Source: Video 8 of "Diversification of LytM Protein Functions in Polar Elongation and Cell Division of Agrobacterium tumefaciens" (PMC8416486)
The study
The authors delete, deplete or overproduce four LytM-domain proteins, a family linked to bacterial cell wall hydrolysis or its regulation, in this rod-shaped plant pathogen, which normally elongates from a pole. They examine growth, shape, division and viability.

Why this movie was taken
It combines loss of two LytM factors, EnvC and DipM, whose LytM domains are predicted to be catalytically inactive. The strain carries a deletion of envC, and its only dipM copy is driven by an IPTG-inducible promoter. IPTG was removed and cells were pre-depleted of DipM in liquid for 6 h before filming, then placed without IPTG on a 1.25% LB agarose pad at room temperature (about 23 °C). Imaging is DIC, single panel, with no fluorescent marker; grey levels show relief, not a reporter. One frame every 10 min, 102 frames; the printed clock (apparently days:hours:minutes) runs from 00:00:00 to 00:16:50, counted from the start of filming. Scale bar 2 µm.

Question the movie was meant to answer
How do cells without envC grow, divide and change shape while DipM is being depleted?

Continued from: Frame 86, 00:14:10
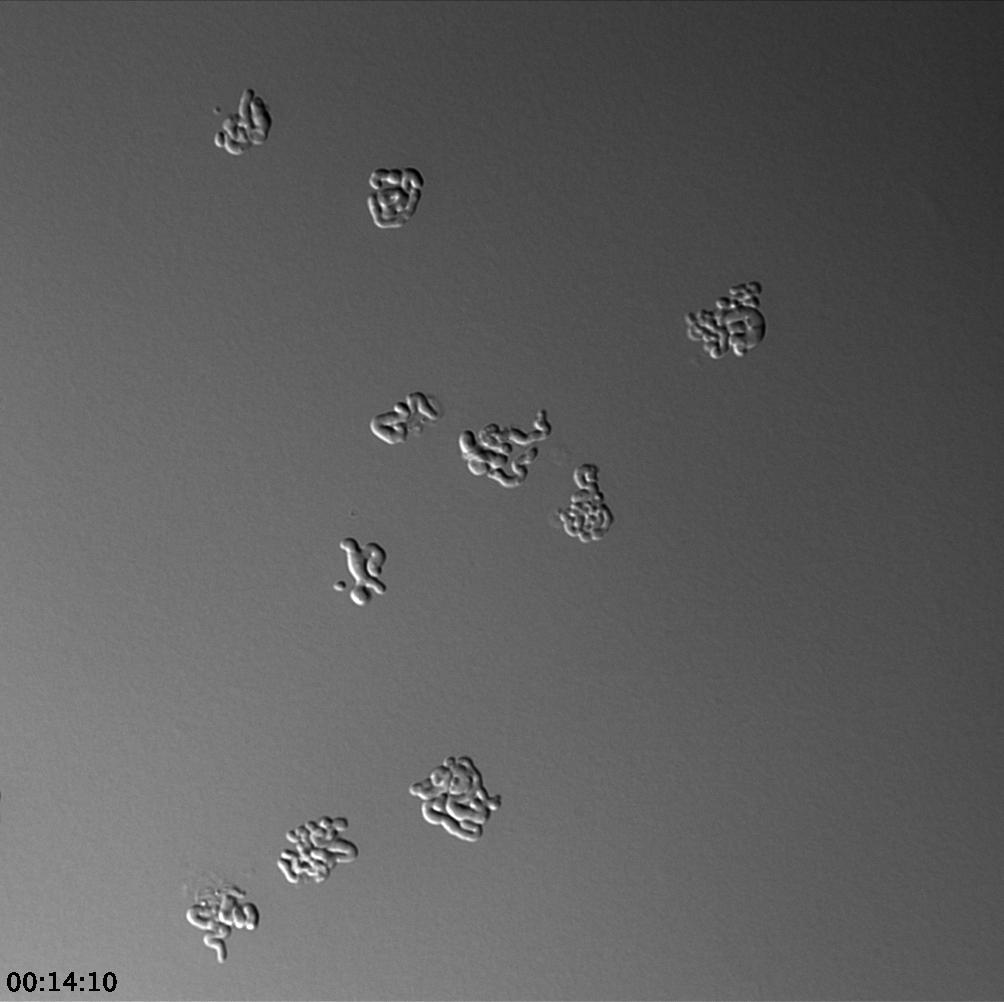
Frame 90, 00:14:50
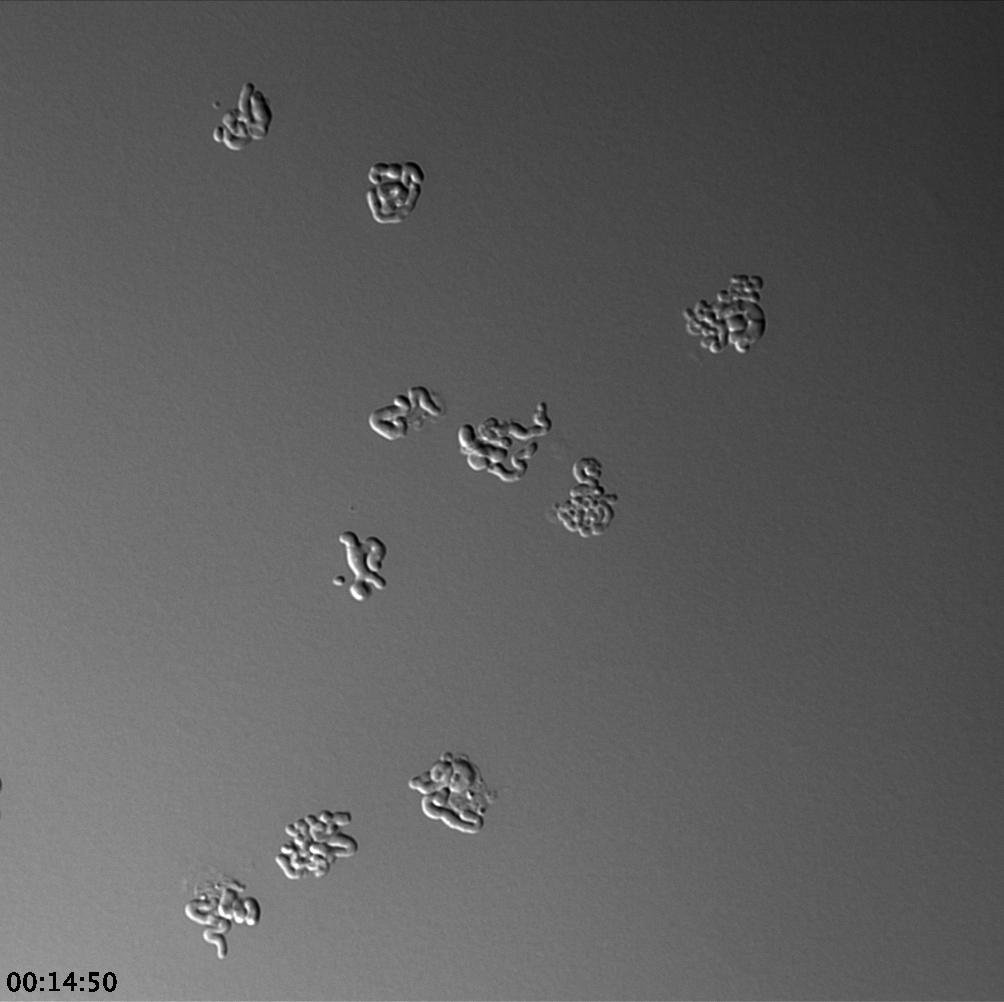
A fourth lysis occurs, in the uppermost of the three groups near the bottom, whose arms wrap around broad bodies. The long arm on its outer side and the adjoining broad inner lobe both lose most of their relief between 14 h 10 min and 14 h 20 min, leaving thin outlines. The knob at the arm's edge weakens in the same step and fades by 14 h 30 min, after which granules remain. Either one branched compartment emptied almost at once, with the knob draining late, or neighbouring compartments failed in turn; DIC cannot separate these.

The remaining broad bodies and lower arm stay sharp, so they were probably sealed off by septa. Because a narrow arm and a broad lobe emptied together, the movie does not show whether widening weakened the wall that broke. A local defect at a septum or branch, where hydrolysis is poorly controlled, is also plausible.

Right of centre, a small knob protrudes from the compact cluster from about 14 h 30 min and lengthens. In the upper-right group, a lobe enclosed by the curved body begins to round up. The X-shaped cell shows little change.

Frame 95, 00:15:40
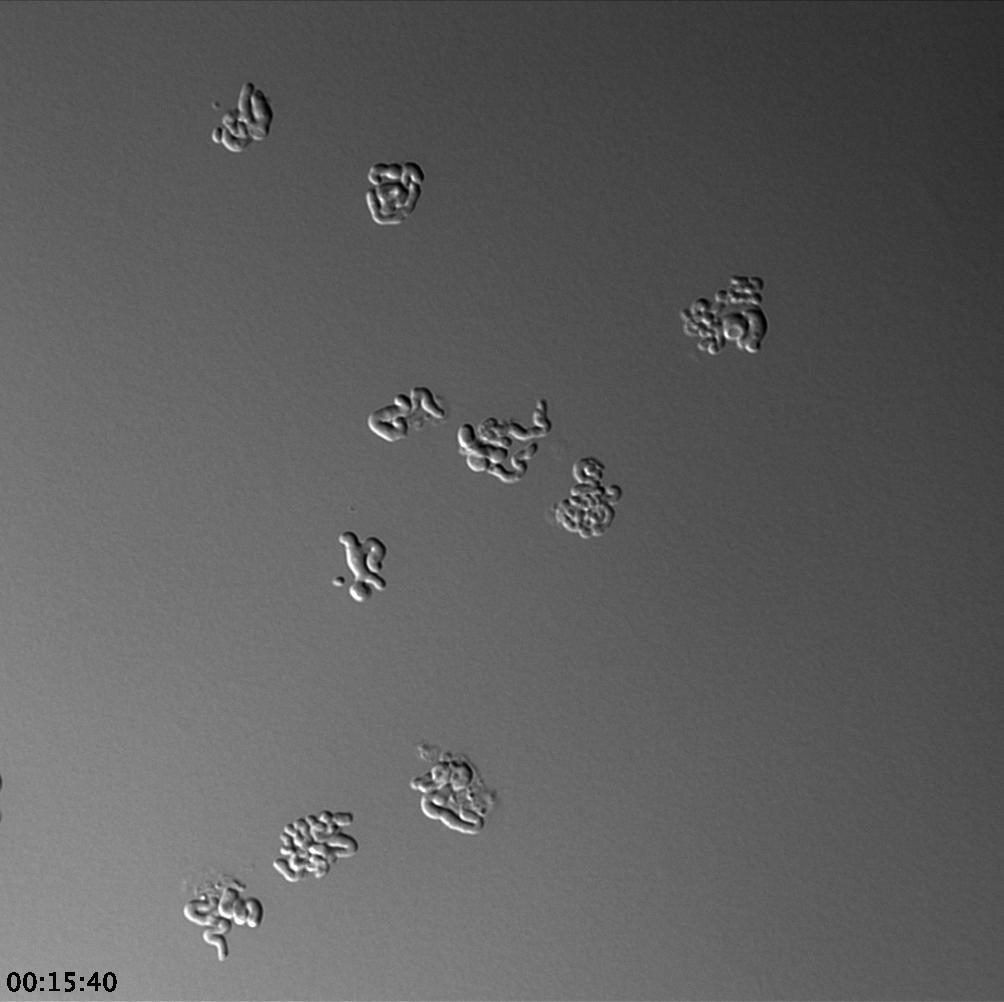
Local wall failure and local outgrowth continue side by side. In the uppermost of the three groups near the bottom, granular debris appears beyond the upper edge by 15 h 10 min and persists. A small compartment there has probably burst, or the earlier rupture released more material. The source is unclear, but the broad bodies and lower arm keep their relief, so they still appear sealed.

Right of centre, the small knob proves to be a real outgrowth: it rounds up progressively over 50 min into a distinct lobe on a narrow base. Wall synthesis at an extra site could build it, or turgor could push out a weak patch of wall; its roundness favours bulging, but DIC cannot distinguish the two.

In the upper-right group, the lobe enclosed by the curved body swells into a smooth dome, widening from about 2 to 3 µm over successive frames while its neighbours stay sharp. The steady rise rules out a passing tilt or focus change and suggests that turgor is stretching wall that is not being reinforced. The X-shaped cell barely changes.

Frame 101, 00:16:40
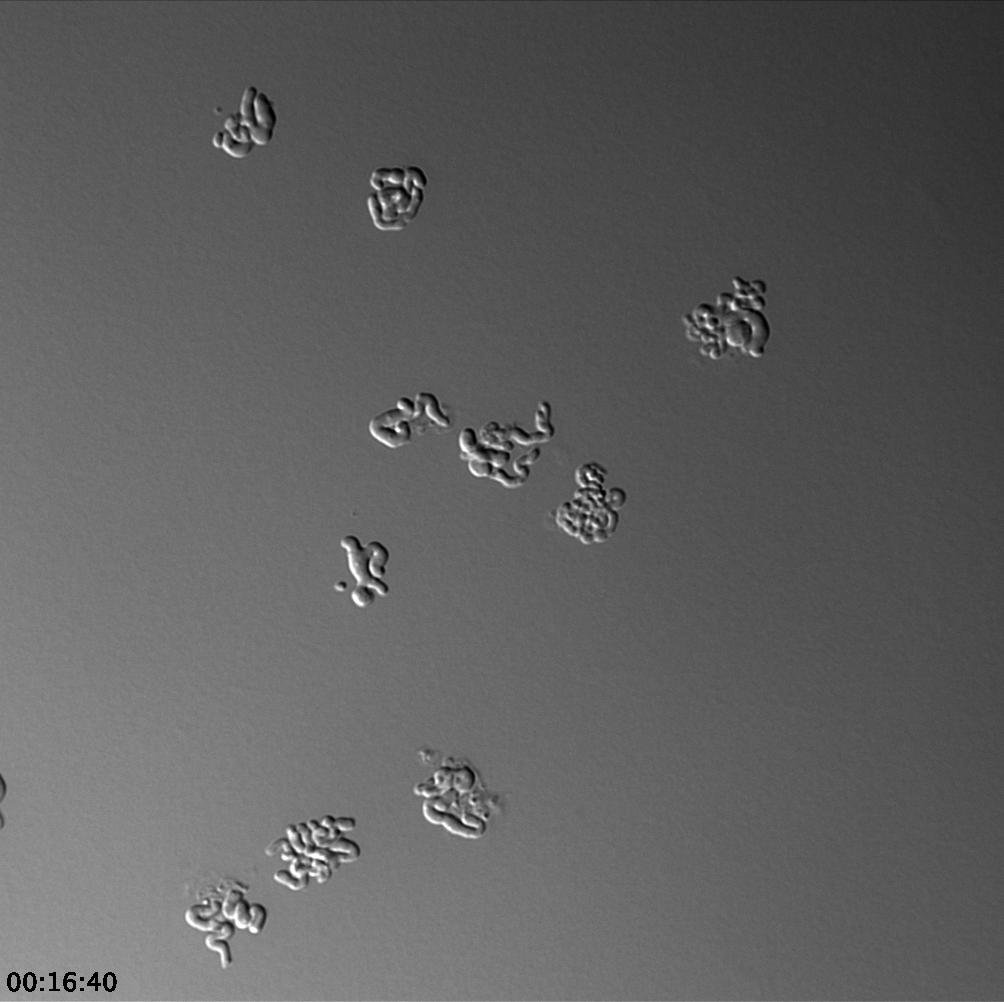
Turgor is now swelling some compartments, and two of them lose relief before the interval ends. In the upper-right group, the dome enclosed by the curved body reaches about 3.5 µm across by 16 h 10 min, holds until 16 h 30 min, then flattens by 16 h 40 min, as a swollen compartment beginning to fail would. The knob right of centre also rounds up further on its narrow base and stays intact. Without EnvC and with little DipM, hydrolases may be loosening wall that synthesis does not reinforce, though DIC cannot show this.

In the middle of the three groups near the bottom, a slender arm lengthens outward until about 16 h 20 min, then empties over the next 20 min, leaving a faint, low-relief outline. Its tip keeps some relief for longest. The neighbouring lobes stay sharp, again as if sealed off. Here a freshly extended, narrow arm is what fails, so new wall may be as vulnerable as swollen wall.

The X-shaped cell changes little, and the other survivors grow slowly without separating.

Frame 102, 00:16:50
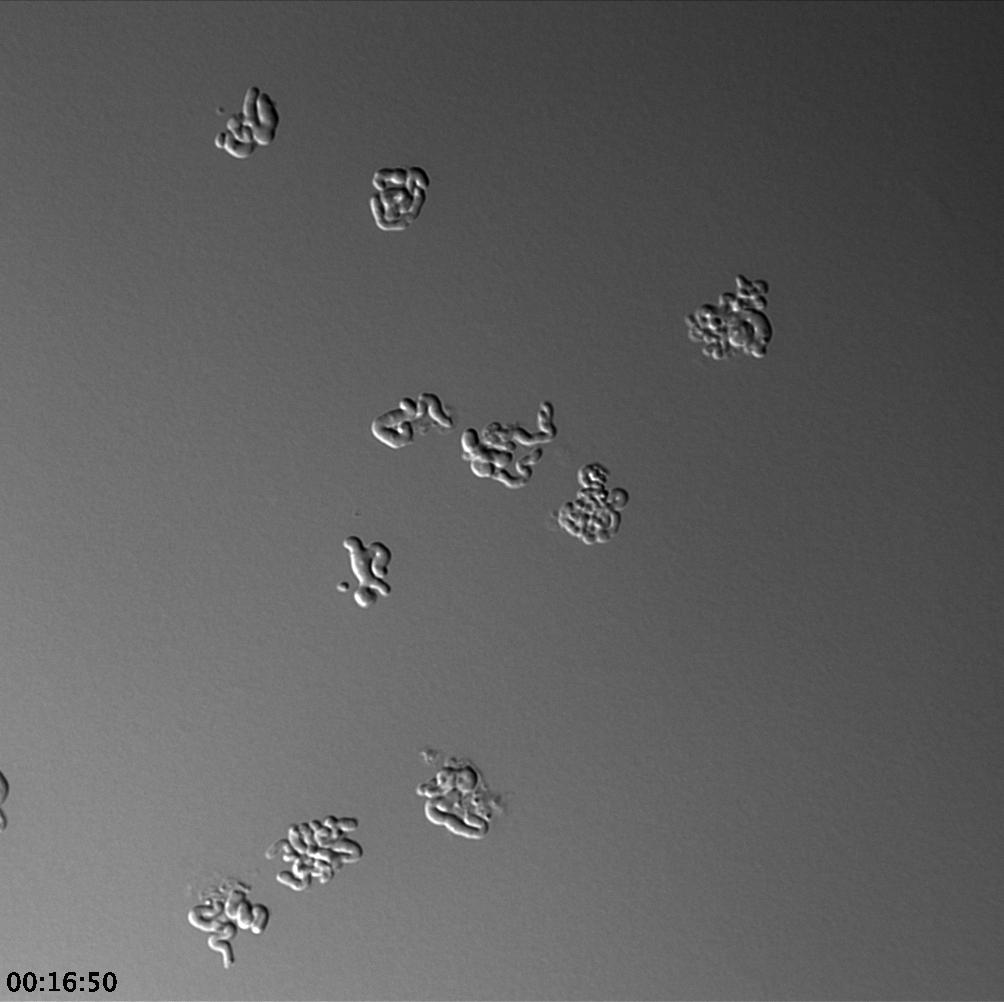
The swollen lobe in the upper-right group probably fails in these last ten minutes: its smooth dome, already flatter at 16 h 40 min, breaks up into an uneven, granular interior inside the curved body, which keeps its own outline. Rupture or partial loss of turgor would fit a compartment that had just swollen, and a local focus change is less likely because nearby lobes stay sharp. No later frame can confirm it.

Elsewhere the survivors only drift. The knob right of centre stays round and intact, the X-shaped cell shows no change, and the faint outline in the middle of the three groups near the bottom persists, supporting a burst there.

Over nearly 17 h, cells without EnvC and with DipM depleted still built wall, covering roughly ten times their starting area, but mostly as branched, bulging clusters that separated poorly and lost compartments one by one. Misregulated septal hydrolysis, with growth at extra sites, probably explains this, but this movie cannot apportion the effect between EnvC and DipM.

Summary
*A. tumefaciens* must coordinate polar wall synthesis, septum formation and septal cutting. EnvC and DipM are thought to regulate the cutting; here envC is deleted and DipM is being depleted. At 0:00 the cells are short, bent or notched. They grow from the first half hour, covering about 10% more area by 0:30, a quarter more by 1:00 and nearly three times as much by 4:50, with an early doubling time near 3 h. Between 1:30 and 2:40 several notched cells fold or swing suddenly, as if septa were partly cut. By 4:50 cells form Y-shapes and branched clusters, and through 7:00–13:20 they add arms, knobs and bulbs while mostly staying in contact. Expansion slows late, to a doubling time of roughly 12 h.

Compartments then empty locally: at 8:00–8:20, by 10:20, by 11:30 and at 14:10–14:30, the last in the uppermost of the three bottom groups. A newly grown arm of the middle bottom group empties at 16:20–16:40, and a swollen dome in the upper-right group probably fails at 16:40–16:50. Neighbouring lobes usually kept their relief, so septa had probably sealed many compartments. Several clusters never visibly lysed.

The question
The movie answers this partly. Cells lacking EnvC and depleted of DipM keep growing, but become branched, swollen clusters instead of straight rods (0:00, 4:50, 13:50). Constrictions form, and sharp survivors beside emptied lobes (9:10, 13:20, 16:50) imply that some septa close. Daughter separation is rare; the small body beside the X-shaped cell, set apart by 4:50, is the best candidate. Viability falls late and locally. DIC cannot map shared cytoplasm, wall synthesis or hydrolase activity, so incomplete septation and failed cutting stay mixed.

This movie contains no control and DipM is not measured, but the study's other movies help. Wild-type cells become packed colonies of short rods within 7 h. Cells lacking only envC already start bent and lobed and make compact lobed clusters. Cells depleted only of DipM start as near-straight rods, then branch, widen and often lyse. The starting shapes here therefore resemble envC loss, and the later arms, broad bodies and bursts resemble DipM depletion. This is a comparison by eye; some swollen lobes also occur without envC alone.

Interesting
1. Lysis stays compartmental: neighbours survive for hours. Septation may finish while outer-wall separation fails. I am fairly confident of the survival, less of the cause. Membrane dye with photobleaching of cytoplasmic GFP would test which lobes are connected.

2. Clusters diverge. The small cell right of centre becomes many compact lobes and grows by about a third from 13:50 to 16:50, whereas the X-shaped cell has few broad lobes and gains only about 9%. Different residual DipM or placement of division sites could explain this. The difference is clear, the cause a guess. Tagged DipM and FtsZ, with fluorescent D-amino acids, followed by lineage, would test it.

3. Narrow arms and round bulbs grow together in one cluster, and both can burst. Arms and forks may reflect split or extra polar growth zones, as when PopZ is missing (PMC5686542); bulbs may reflect weak or dispersed wall. Confidence is moderate for the shapes and low for the mechanism. Pulse labelling of new wall, plus osmotic support to see whether bulging and lysis fall, would separate synthesis from turgor-driven stretching.

